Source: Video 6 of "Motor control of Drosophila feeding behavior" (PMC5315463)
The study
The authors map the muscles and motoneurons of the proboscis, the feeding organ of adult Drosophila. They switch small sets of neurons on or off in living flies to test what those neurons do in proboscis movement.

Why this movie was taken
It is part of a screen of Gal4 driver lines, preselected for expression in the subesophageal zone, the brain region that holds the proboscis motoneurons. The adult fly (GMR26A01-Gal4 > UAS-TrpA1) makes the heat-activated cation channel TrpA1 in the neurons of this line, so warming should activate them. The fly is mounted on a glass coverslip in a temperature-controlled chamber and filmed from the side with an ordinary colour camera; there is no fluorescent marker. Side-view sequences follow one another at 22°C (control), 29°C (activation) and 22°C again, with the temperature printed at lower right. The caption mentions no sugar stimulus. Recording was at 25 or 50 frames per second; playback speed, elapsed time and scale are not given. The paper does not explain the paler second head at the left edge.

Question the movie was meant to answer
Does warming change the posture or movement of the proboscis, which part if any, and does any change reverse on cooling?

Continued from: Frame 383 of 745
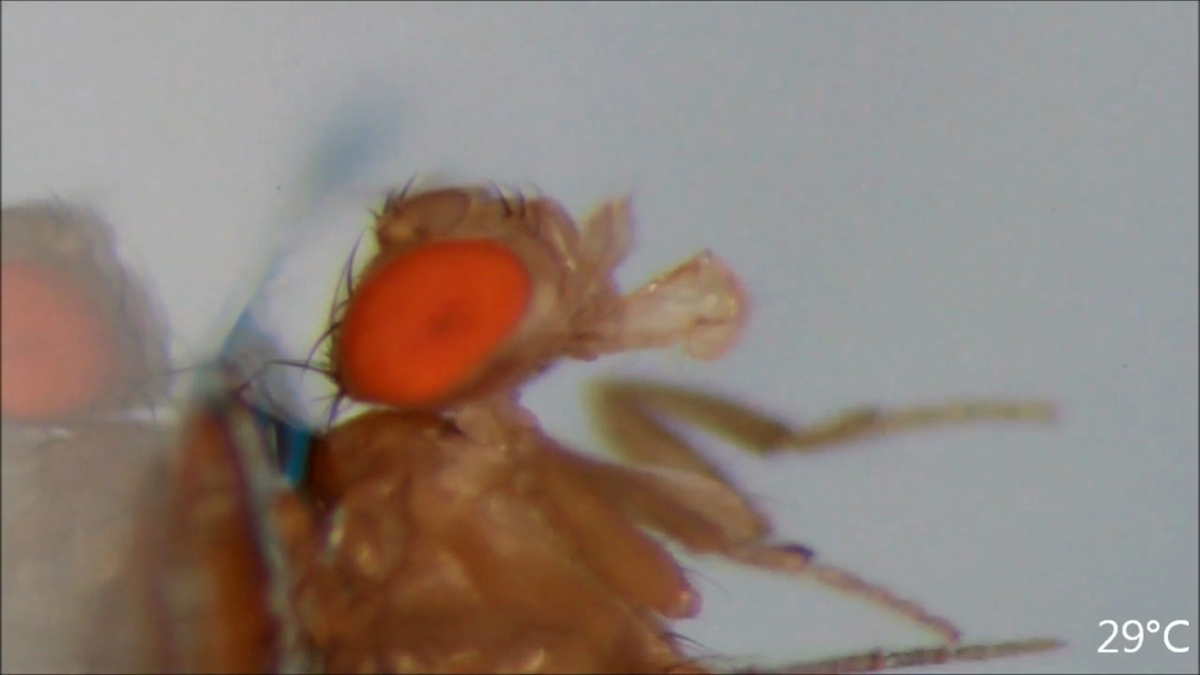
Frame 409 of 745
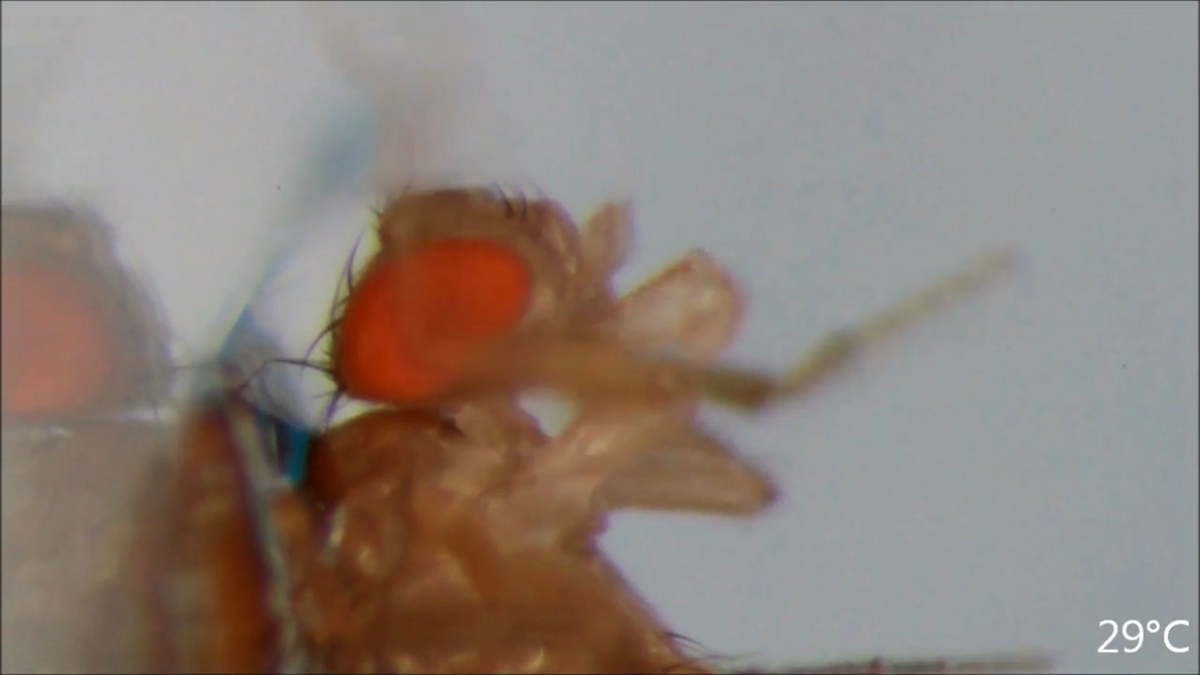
The fly holds its proboscis out throughout this 29°C interval, even while its larger leg segments are almost still. This strengthens the case for tonic drive to the extensor muscles, consistent with continued TrpA1 depolarisation, although this fly alone cannot exclude an effect of heat itself. The tip dips and rises slightly while the eye stays nearly fixed, so the posture may not be perfectly rigid. However, the proboscis neither folds back nor extends repeatedly, and the labella show no clear spreading.

The leg circuits remain active in a graded way. The far foreleg's tarsus bends down and lifts while its femur and tibia hold position, then the near foreleg erupts into motion. Its distal part blurs first, and soon the leg swings up across the lower face and eye, with another blur above the head. This may be a grooming stroke or struggling. The visible edge of the proboscis stays in place behind the leg, so the held extension and this leg movement are largely separable.

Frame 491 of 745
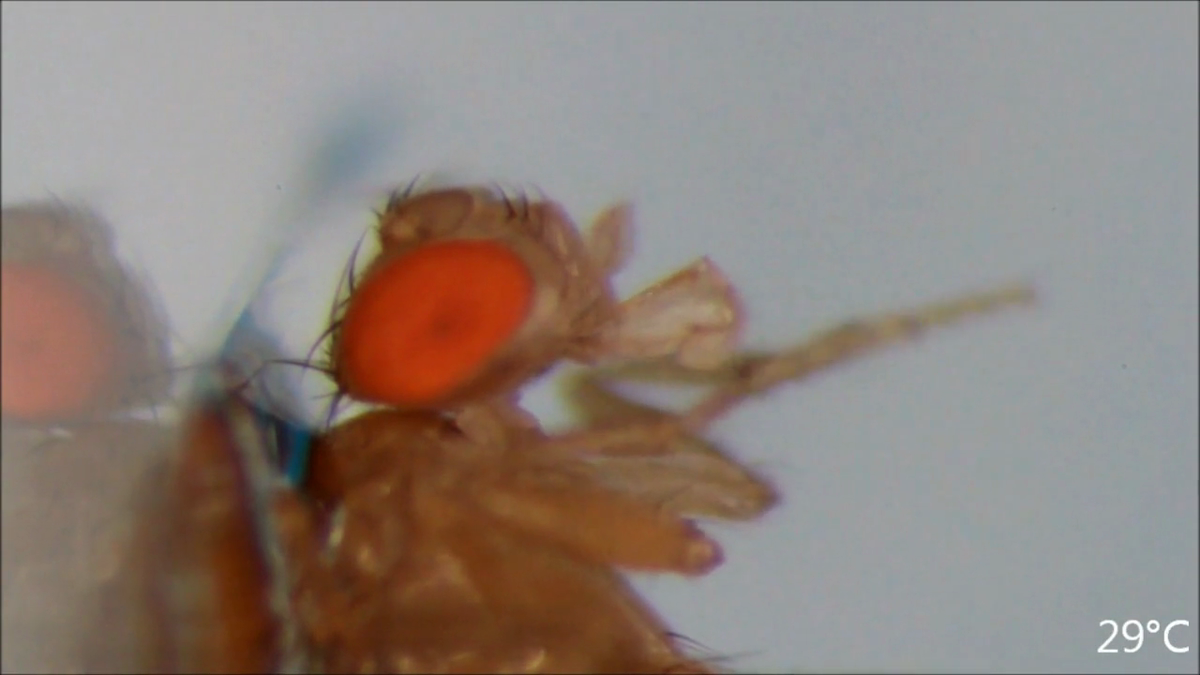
The fly's proboscis stays out at 29°C through another bout of vigorous leg activity, so the driven posture does not depend on what the legs do. Both forelegs first beat around the head: one folds across the eye and lower face while the other swings up in front of the mouthparts and reaches forward, and they cross close to the proboscis. They then slow. The near tibia comes to lie across the face with its tarsus above the head, sinks past the base of the proboscis and settles on its thoracic side. The far foreleg lowers its distal part more gradually, lifts in one brief jerk and ends beside its partner. The passes over the eye and face make a short head-grooming bout plausible, but rubbing is not proven.

With both legs clear, the proboscis neither folds back nor lengthens; its tip moves only slightly. This fits sustained drive to a haustellum extensor under TrpA1 activation, though heat alone remains possible. Compared with a full feeding extension, the rostrum has not swung out and the labella show no obvious spreading, so the neurons probably recruit only part of the feeding musculature.

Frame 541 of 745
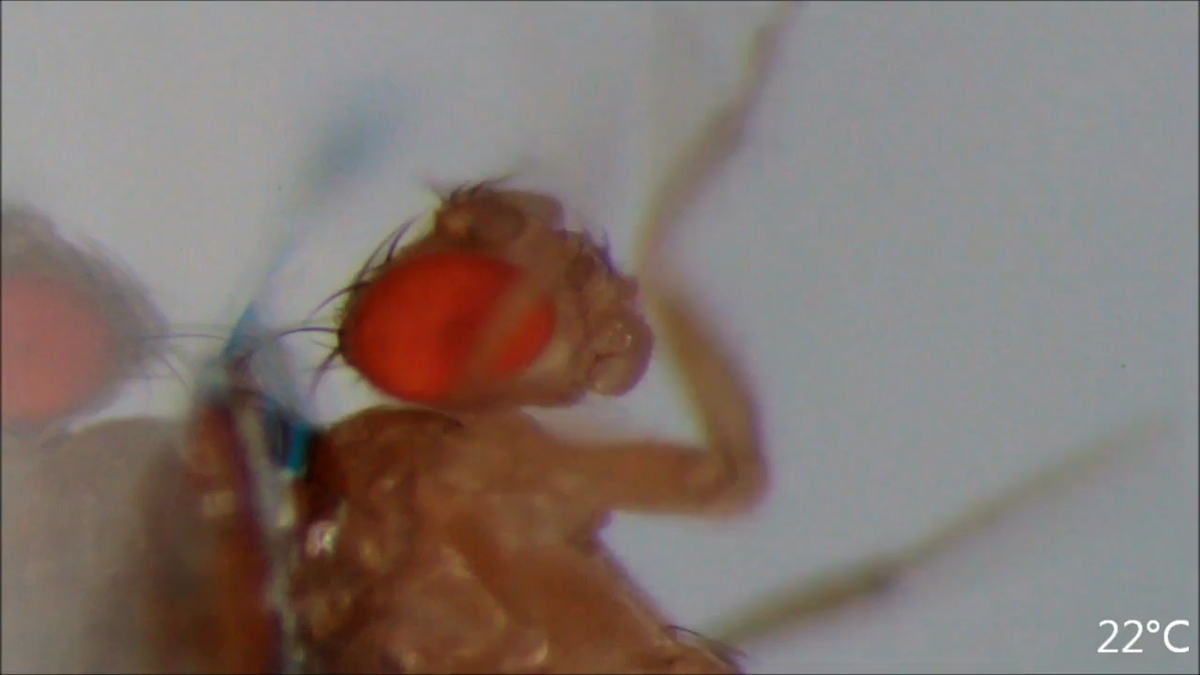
The fly has its proboscis folded again at 22°C, so the extended posture reverses on cooling. Up to the end of the 29°C sequence, the haustellum and labella project as a steady pale wedge that bobs only slightly. The foreleg femora and tibiae stay folded, with only slow adjustments until the near foreleg lifts distally. After the cut to 22°C, the creased lobe sits against the face, about half as far from the eye margin, and the palp no longer stands clear. The head has also rotated, but not enough to explain this shortening.

As TrpA1 closes, the haustellum extensor probably loses its drive, and flexor muscles with cuticle elasticity fold the haustellum back against the rostrum. The folding itself is unseen. Reversal argues against damage or fatigue, but only flies without TrpA1 activation could exclude heat itself.

The forelegs are raised again, one crossing the eye and the other standing just in front of the proboscis with a visible gap, so it is probably not pushing the proboscis in.

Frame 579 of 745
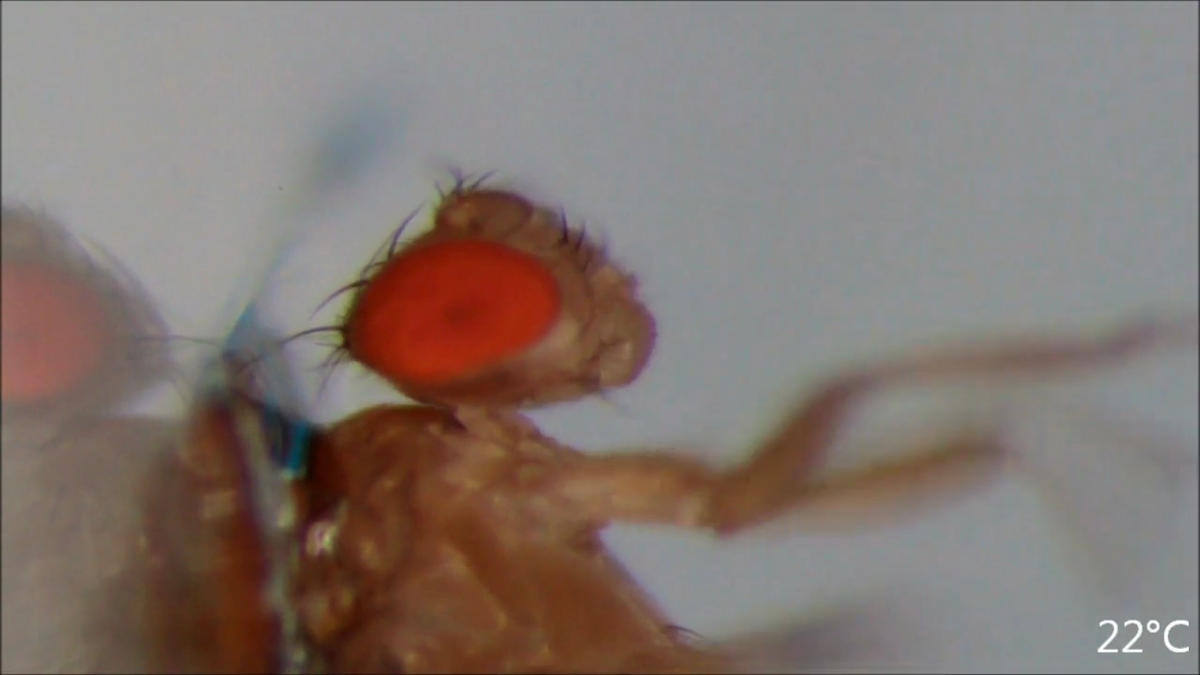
The fly keeps its proboscis folded at 22°C while its legs return to vigorous movement, so the recovered state matches the first baseline. One foreleg folds back across the eye and mouthparts, its femur lying against the face, while the other reaches forward and then drops. Both then rise together in front of the head, cross and separate, and finally swing down and forward. With the legs clear, the creased haustellum-labella lobe stays close to the face, so no leg is holding it in. This suggests that extensor drive has fallen and stays low, as expected once TrpA1 closes, even during strong leg activity and probable brushes against the face.

Neck muscles tip the head back slightly, which flattens the lobe's outline and exposes fine bristles at its tip without lengthening it.

The legs were calmer for much of the 29°C sequence. The labelled neurons might also suppress leg activity, but the legs had also nearly stopped once at 22°C, so spontaneous variation is just as likely.

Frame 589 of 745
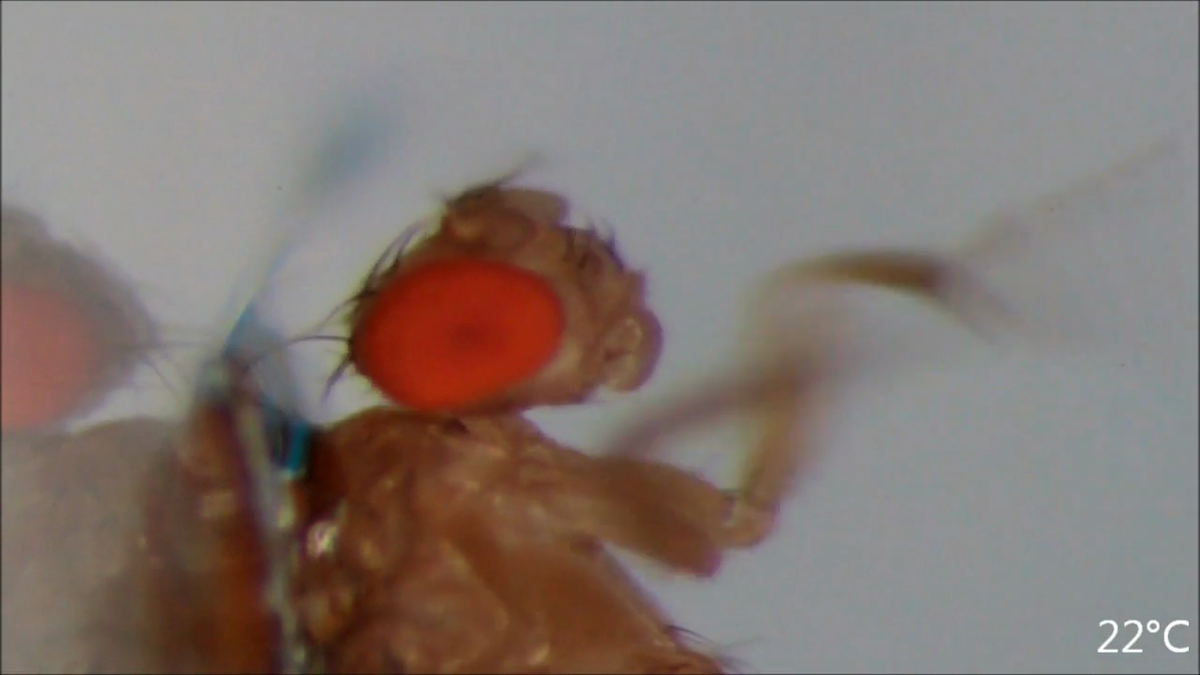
The fly keeps its proboscis folded at 22°C through another burst of leg and neck activity, so the recovery holds. The forelegs work largely independently. One lifts its femur upright with the tibia reaching forward, while the other folds back beside the mouthparts. Both then sweep so fast that their distal segments nearly vanish into blur, and by the end a foreleg is again held femur-up and tibia-forward. This return to a similar pose suggests repeated stepping or struggling driven by leg circuits in the ventral nerve cord, and no rubbing of the face is clear.

Late in the interval the head turns abruptly and settles slightly toward the thorax, showing more of its top and face, probably through neck motoneurons. The turn makes the creased proboscis lobe stand out as a rounded knob, but its distance from the eye barely changes. Neither the rostrum nor the haustellum has extended, which fits extensor drive staying low with TrpA1 closed.

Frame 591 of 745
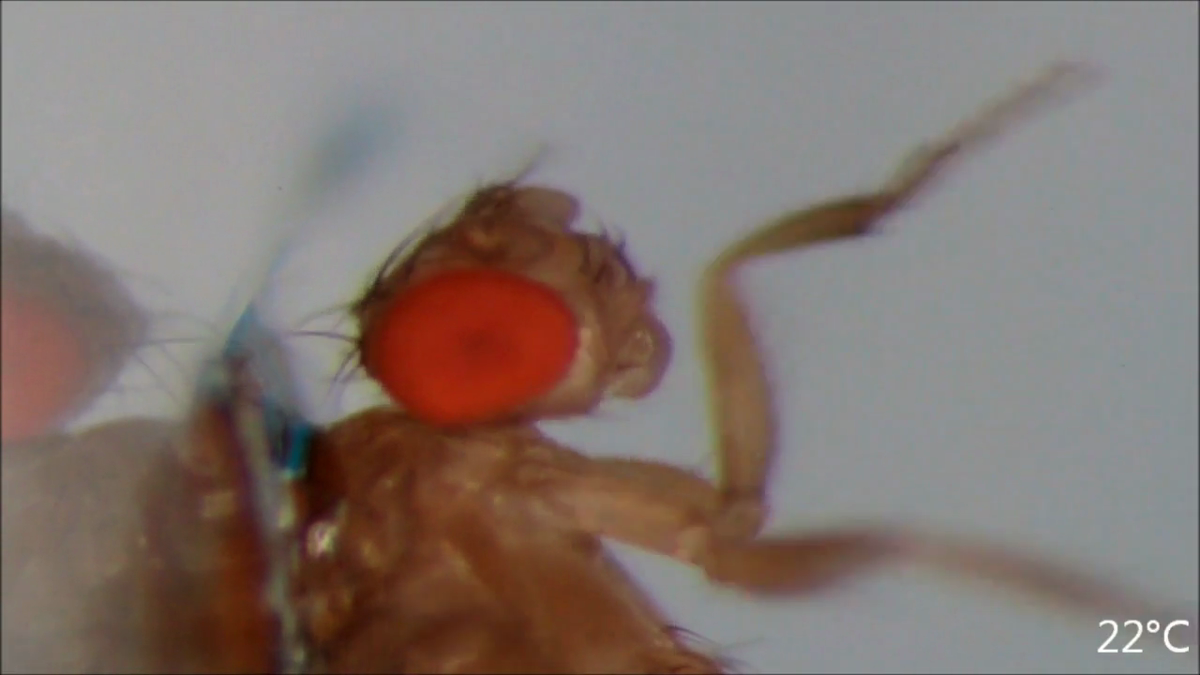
The fly unfolds one foreleg while holding the other raised, showing again how independently its leg circuits drive the two sides. Within two frames, the leg that lay as a blurred shaft below the mouthparts has swung down and straightened forward beneath its partner. Its proximal and knee extensors were probably recruited together, and its soft outline suggests it is still moving. The raised foreleg has brought its femur closer to upright and lifted its tibia and tarsus. That femur is now much sharper, so it has probably slowed. Neither leg rubs the face, so searching or struggling fits better than grooming.

The head shifts slightly forward and toward the thorax, probably through neck muscles, and the proboscis travels with it. With open space between the proboscis and the raised femur, the creased lobe stays close to the face without lengthening. At 22°C, this abrupt leg extension does not recruit proboscis extension, consistent with low extensor drive after cooling.

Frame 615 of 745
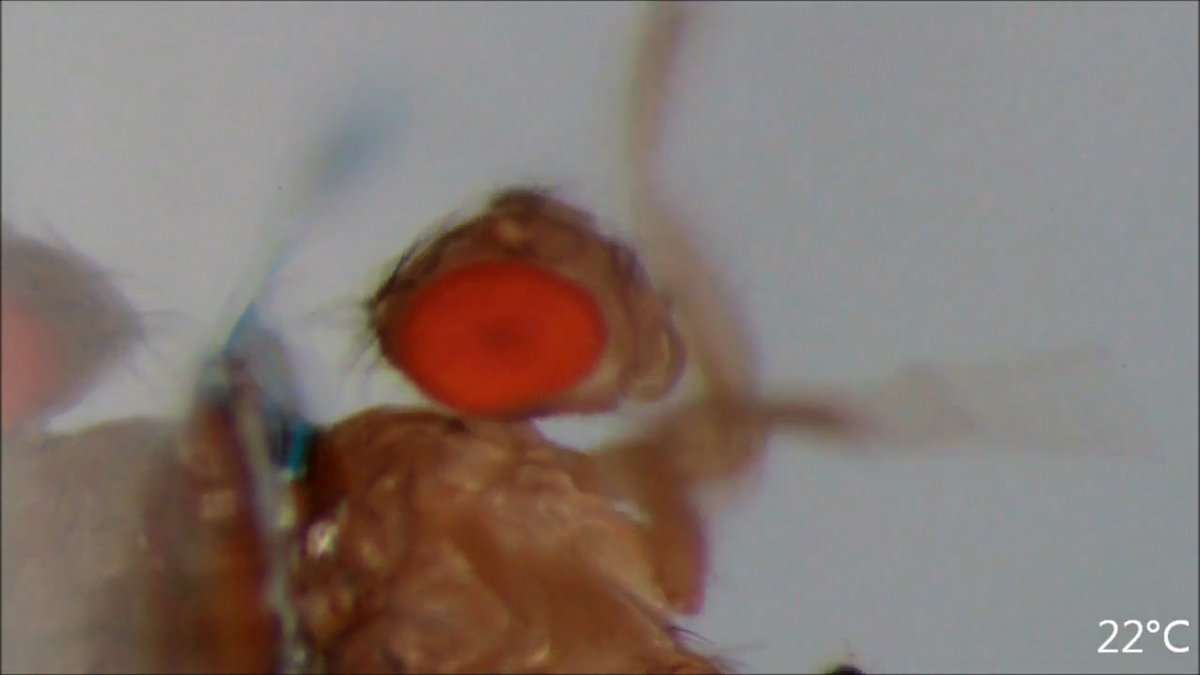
The fly's leg circuits now drive both forelegs through repeated cycles of drawing in and reaching out, with the proboscis folded at 22°C. Both femora fold back beside the mouthparts, swing out and separate, fold back again, then part once more with one femur upright and its partner sweeping as a low blur. By the end the proximal segments have swung to a new angle. Drawing in both legs together qualifies my emphasis on independent control: the two sides are partly coordinated here. That is less like the left-right alternation of walking and could reflect struggling or bilateral head-grooming strokes, although no rubbing is resolved.

The head moves too, probably through neck muscles. It sinks toward the thorax at first, rises again by about a tenth of the eye's length as the leg cycles continue, then shifts forward and twists late, hiding the antenna and facial bristles. The creased proboscis lobe moves with it and lies no farther from the eye. Repeated close leg passes therefore still do not trigger extension, which weakens leg contact as the cause of the 29°C posture.

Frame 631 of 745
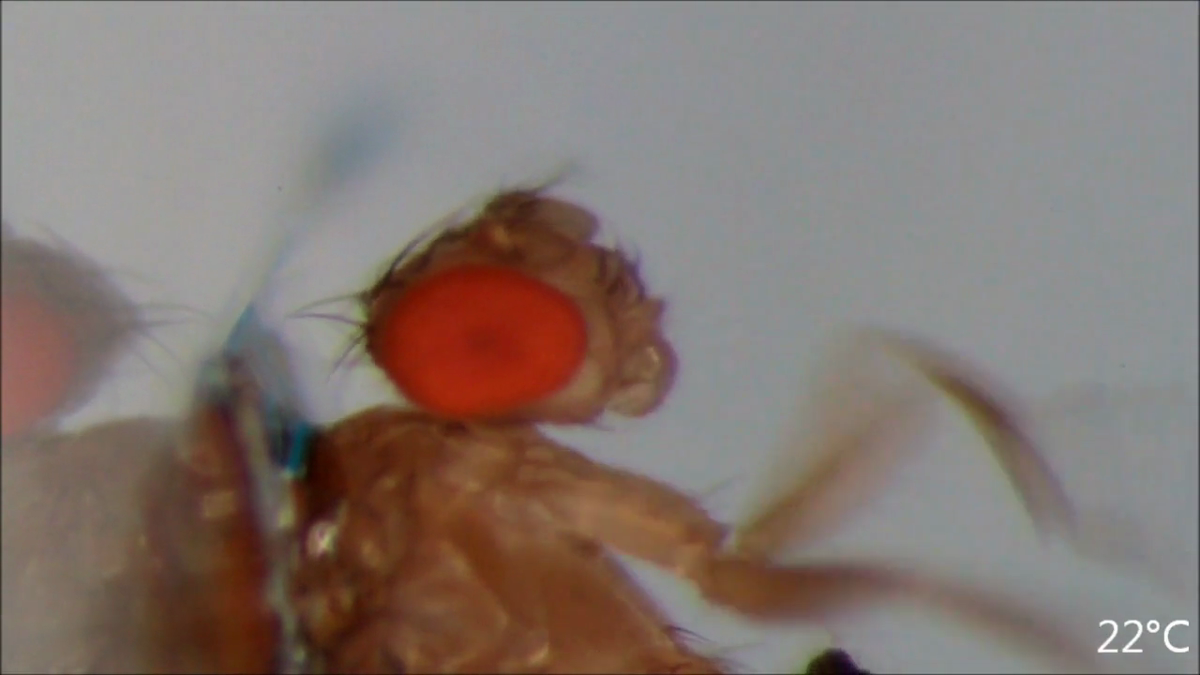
The fly's leg circuits repeat a forward-reaching cycle with partial left-right coordination, while the proboscis stays folded at 22°C. Both forelegs leave their tucked position as the coxae swing forward. One femur stands upright with its tibia reaching ahead, while its partner unfolds lower down. The femora then converge, the coxae draw back, and a second forward swing restores much the same arrangement before the raised leg blurs downward. The coxae move broadly together while the femora and knees differ, so shared proximal drive with separate control of the distal joints is plausible. With no rubbing of the face, searching or struggling fits better than grooming.

The neck muscles probably reverse the last twist, bringing the antenna and facial bristles back into profile, most clearly late in the interval. The creased lobe stands out slightly more as the face turns into view, but no rostrum swing or haustellum unfolding is evident. Even with the forelegs clear of the head, the proboscis stays retracted, consistent with low extensor drive after cooling.

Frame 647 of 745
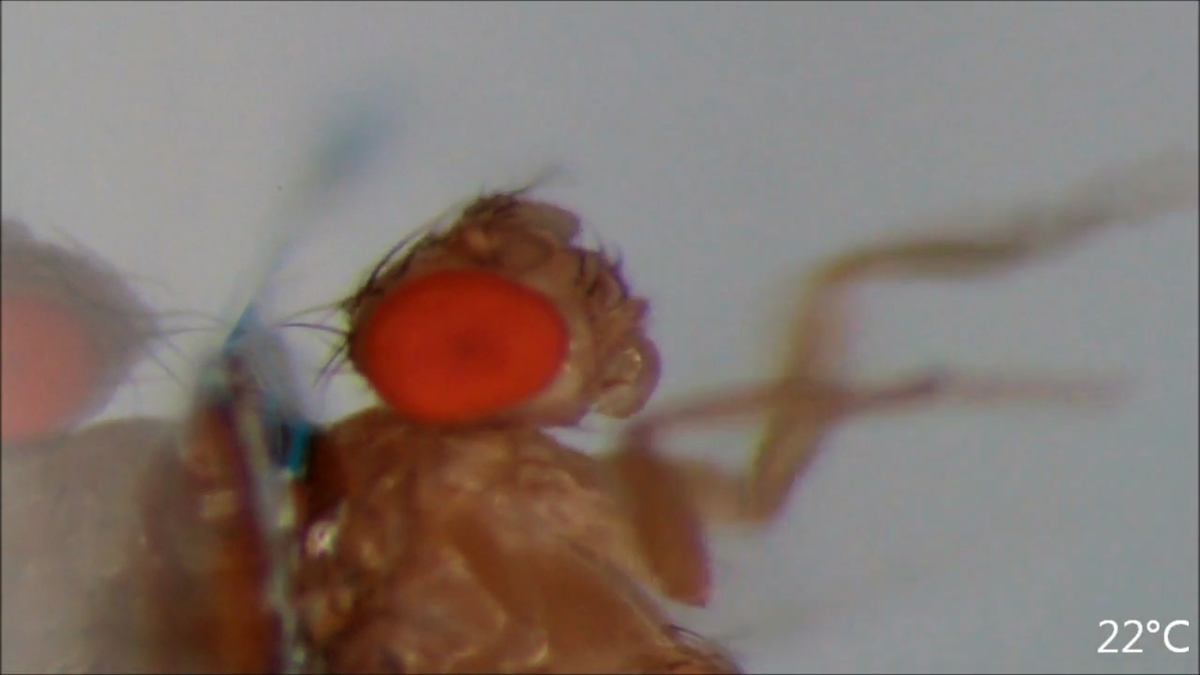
The fly's leg circuits now run the forelegs mostly out of phase, while the proboscis stays folded at 22°C. One leg reaches forward with its femur extended while its partner is tucked against the thorax. Soon one femur is drawn up to the proboscis tip while the other leg lies low and forward. Both then have bent knees with their tibiae fanning forward at different heights. The blur makes it hard to follow each leg's identity, but this looks more like alternating step-like searching or struggling than the paired strokes seen earlier, so coordination between the two sides is probably flexible. No face rubbing is clear.

Late in the interval the neck muscles probably draw the head slightly toward the fly's back. The paler head shifts the opposite way, toward it, as a mirror image in the glass should.

The creased lobe travels with the head and keeps its distance from the eye, even after the femur comes up against its outline. Neither leg proximity nor neck movement triggers extension, consistent with low extensor drive after cooling.

